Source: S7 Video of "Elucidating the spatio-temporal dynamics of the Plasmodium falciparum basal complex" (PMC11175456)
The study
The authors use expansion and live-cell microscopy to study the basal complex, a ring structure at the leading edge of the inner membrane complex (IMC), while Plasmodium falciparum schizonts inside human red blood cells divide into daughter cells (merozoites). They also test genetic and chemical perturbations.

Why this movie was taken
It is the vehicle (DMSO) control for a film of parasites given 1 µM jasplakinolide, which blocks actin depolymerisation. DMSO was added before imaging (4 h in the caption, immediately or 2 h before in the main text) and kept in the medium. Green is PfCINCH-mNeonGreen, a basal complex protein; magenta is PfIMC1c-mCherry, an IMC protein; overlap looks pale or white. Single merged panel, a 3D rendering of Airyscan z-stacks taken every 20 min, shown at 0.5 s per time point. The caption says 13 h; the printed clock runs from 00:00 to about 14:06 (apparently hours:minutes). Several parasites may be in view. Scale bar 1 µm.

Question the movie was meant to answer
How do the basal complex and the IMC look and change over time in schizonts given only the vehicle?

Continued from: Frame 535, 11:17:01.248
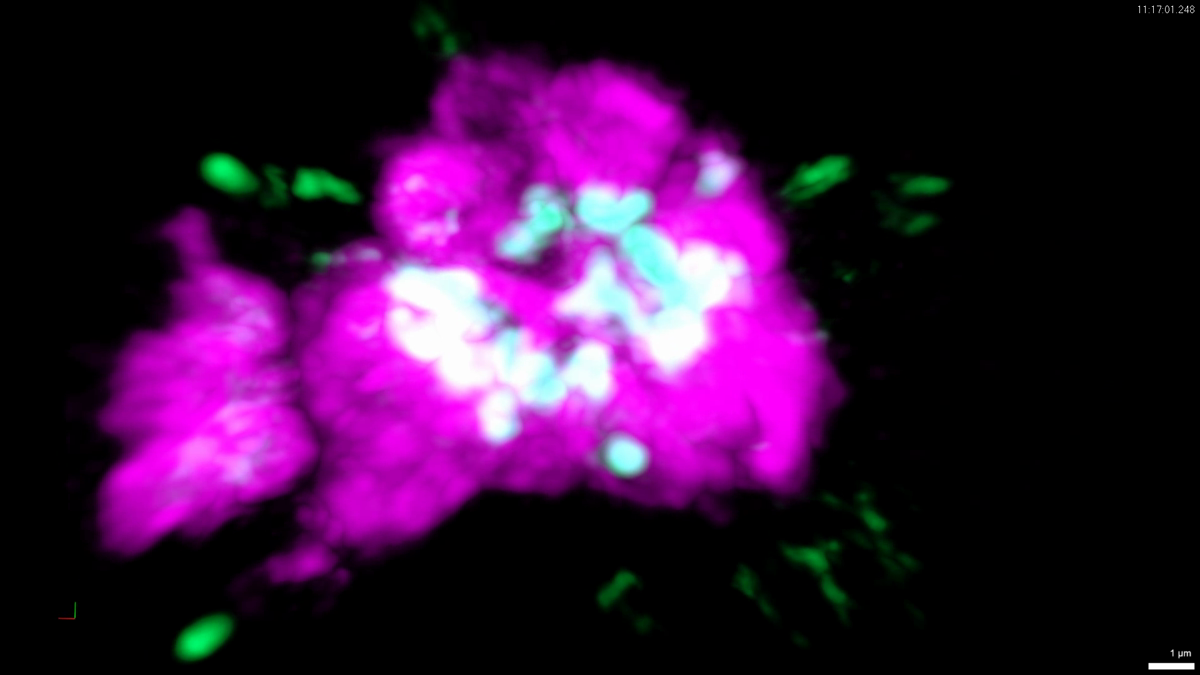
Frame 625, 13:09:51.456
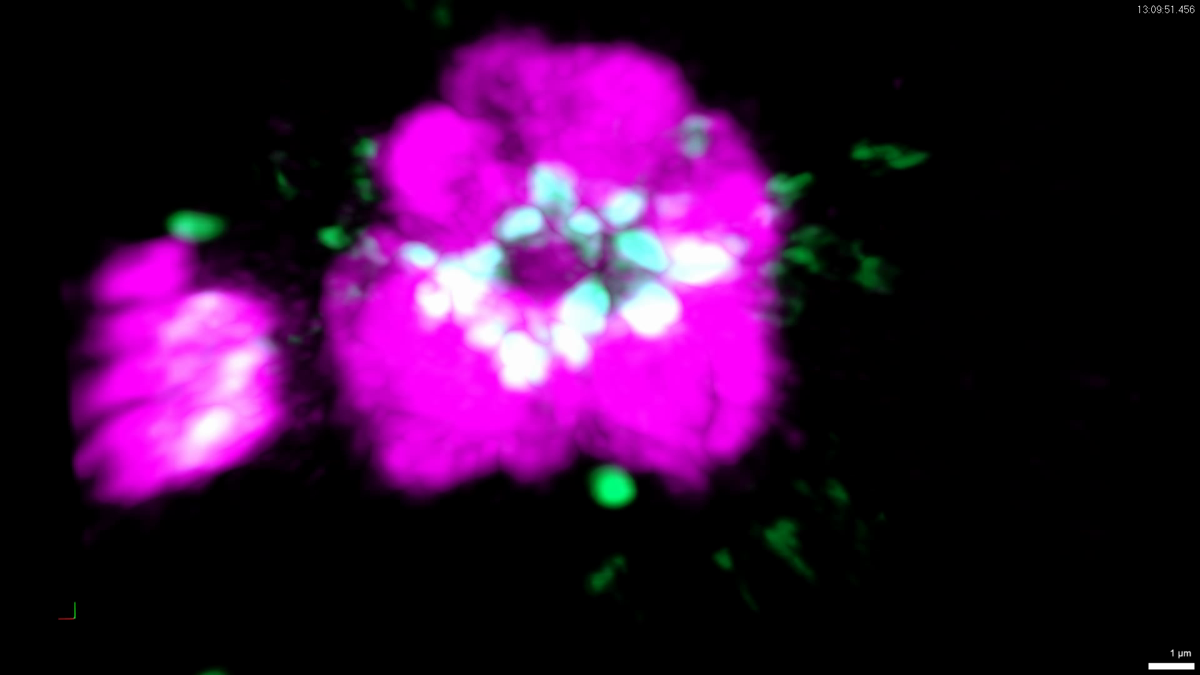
The basal complexes now give the clearest sign yet that they have contracted toward the daughters' bases. Over nearly two hours, with the viewpoint fixed, CINCH comes to cover more than a quarter less area, and its clumps and bars gradually resolve into roughly 15 compact bodies, mostly 0.8–1.3 µm long by the printed bar, ringing a gap about 1.5–2 µm wide. IMC1c fans outward from them, the layout expected of daughters attached at their bases around residual cytoplasm. The separation builds over several time points, clearest in the last two, which argues against a chance tilt, and CINCH stays about as bright, which argues against simple loss. Closure is still inferred, because small openings may be unresolved, some bodies may hold more than one ring, and nothing shows daughters detaching or dispersing.

The schizont also becomes more compact and petal-shaped, its IMC1c area shrinking by about a tenth, perhaps as daughters settle into a rosette. The round CINCH focus now lies outside the IMC1c edge, nearly unchanged in size while the rings gathered in, so it is not one of this schizont's basal complexes.

The neighbouring body spreads, splits into fanned IMC1c fingers and draws together again, with CINCH-overlapping patches toward their inner ends. That strengthens the case for another segmenting parasite, although movement may streak it and the volume's edge cuts it off.

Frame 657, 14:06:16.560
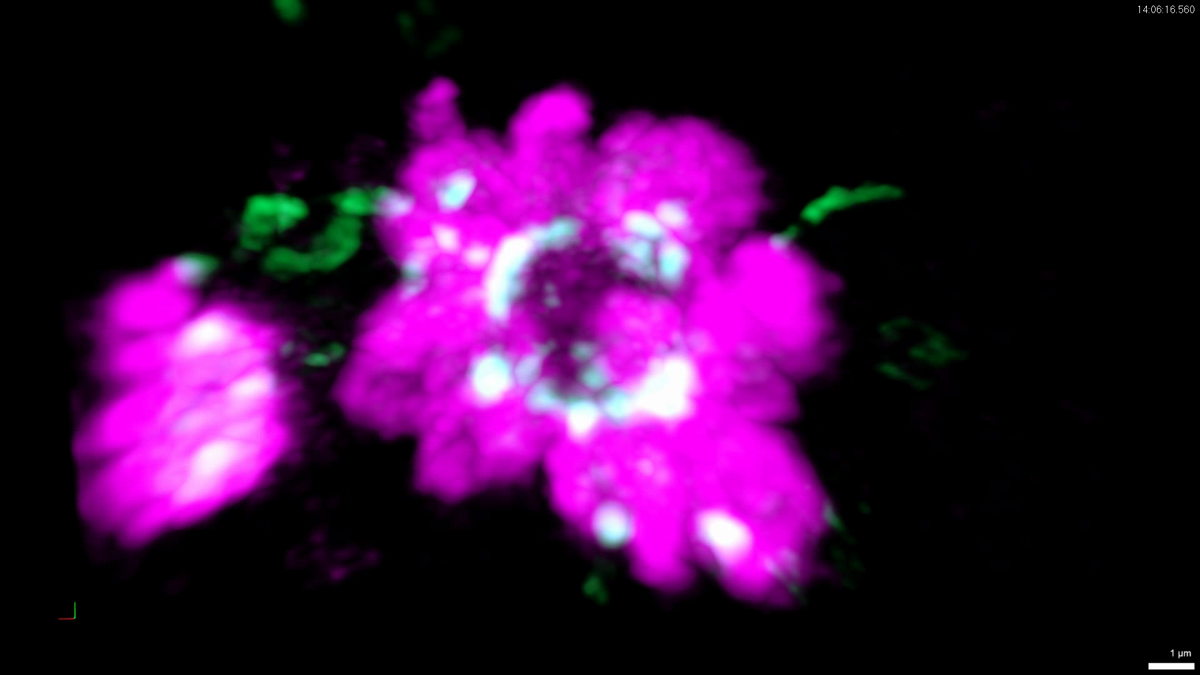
The daughters now seem to be loosening from their tight rosette, as expected once segmentation is nearly complete. Their CINCH bodies first partly merge into an arc, then sit farther apart around a gap that widens by half or more, and the whole set spreads outward by about a quarter even as CINCH shrinks further in area and dims slightly. IMC1c draws in a little more, then in the last step spreads and breaks at its border into distinct lobes, several 1–1.7 µm wide by the printed bar. Several small CINCH spots now lie well out among the lobes, so daughters may no longer all point their bases at one centre; one of these spots is probably the old round focus, and does not count. Weaker ties to the residual cytoplasm would explain the spreading, but turning and overlap could contribute. An IMC1c projection with CINCH spots briefly extends from the upper edge at 13:28 and is gone 19 minutes later, more likely a passing neighbour or a turned daughter than release. CINCH is still mostly compact, though the arc hides individual rings, so completed contraction stays inferred. No daughter clearly leaves, so egress is not shown.

The neighbouring body keeps its IMC1c fingers, with CINCH-overlapping patches toward their inner ends, further favouring a segmenting parasite. This vehicle-treated schizont thus went from wide CINCH hoops to compact basal bodies on IMC1c-rich daughters.

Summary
Each daughter merozoite grows an inner membrane complex (IMC) from its apical end, with the basal complex at the IMC's leading edge. In earlier work, this ring expands, then contracts at the daughter's base. In the main schizont, patchy CINCH loops (00:00) became continuous hoops by about 01:53; they widened by roughly a fifth over three hours, and CINCH within them about doubled in brightness by 04:42. IMC1c was almost undetectable until about 04:00–04:42, then rose steadily for some five hours. From about 06:16 it formed a fringe outside CINCH that deepened through 08:28, probably as the alveolin scaffold accumulated in elongating daughters. Between 08:28 and 13:10 the area covered by CINCH fell by about 60 percent at nearly constant brightness, ending as some 15 compact bodies around a gap, probably residual cytoplasm. At 14:06 these spread apart and IMC1c formed separate lobes, suggesting nearly complete segmentation; no daughter visibly left. The schizont shifted and the rendering turned, so I compare the population of rings and do not track single ones. The printed bar probably exaggerates absolute sizes.

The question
The movie answers it largely. With vehicle alone, CINCH goes from patchy loops (00:00) to widening open hoops (02:49), then a crowded network (07:12), mixed narrow loops and bars (10:20), and compact bodies around a centre (13:10). IMC1c goes from nearly absent to an outer fringe (07:12), then petal-like lobes (14:06). This order fits expansion followed by slow contraction over several hours as daughters segment. The gathering of CINCH as a population is measurable; closure of each ring is not, because overlap and saturation can hide openings. Maximum ring width in another live study was about 1.07 µm, reached before contraction (PMC10317984), close to the roughly 1.2 µm crest-to-crest size here. One main schizont cannot show how typical this timing is, or what jasplakinolide changes, although another vehicle film from this paper (S10) also shows wide CINCH rings before IMC1c appears outside them.

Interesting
IMC1c became clear hours after CINCH formed wide hoops. The alveolin may load late onto existing IMC, or its mCherry may mature slowly. In *P. berghei*, IMC1c is assembled after pellicle formation (PMC4200347), which favours late loading. Strong IMC1c in other bodies from the first frame argues against a detection failure. I am confident of the delay, unsure of its cause. Expansion microscopy with antibodies to IMC1c and an IMC membrane protein would test this.

Smaller loops coexisted with wide ones from about 07:50, so daughters may contract their basal complexes asynchronously. Confidence is low, because tilt narrows rings. Faster, gentler imaging with single-ring tracking, or expansion microscopy of staged parasites, could test it.

A round CINCH focus about 0.9–1 µm wide persisted beside the schizont from about 06:35 to the end, changing little while the rings gathered in. It could be a CINCH aggregate, discarded basal complex material or autofluorescence. I am sure that it persists, but not what it is. Untagged parasites, a second basal complex marker and brightfield imaging of haemozoin would help separate these.

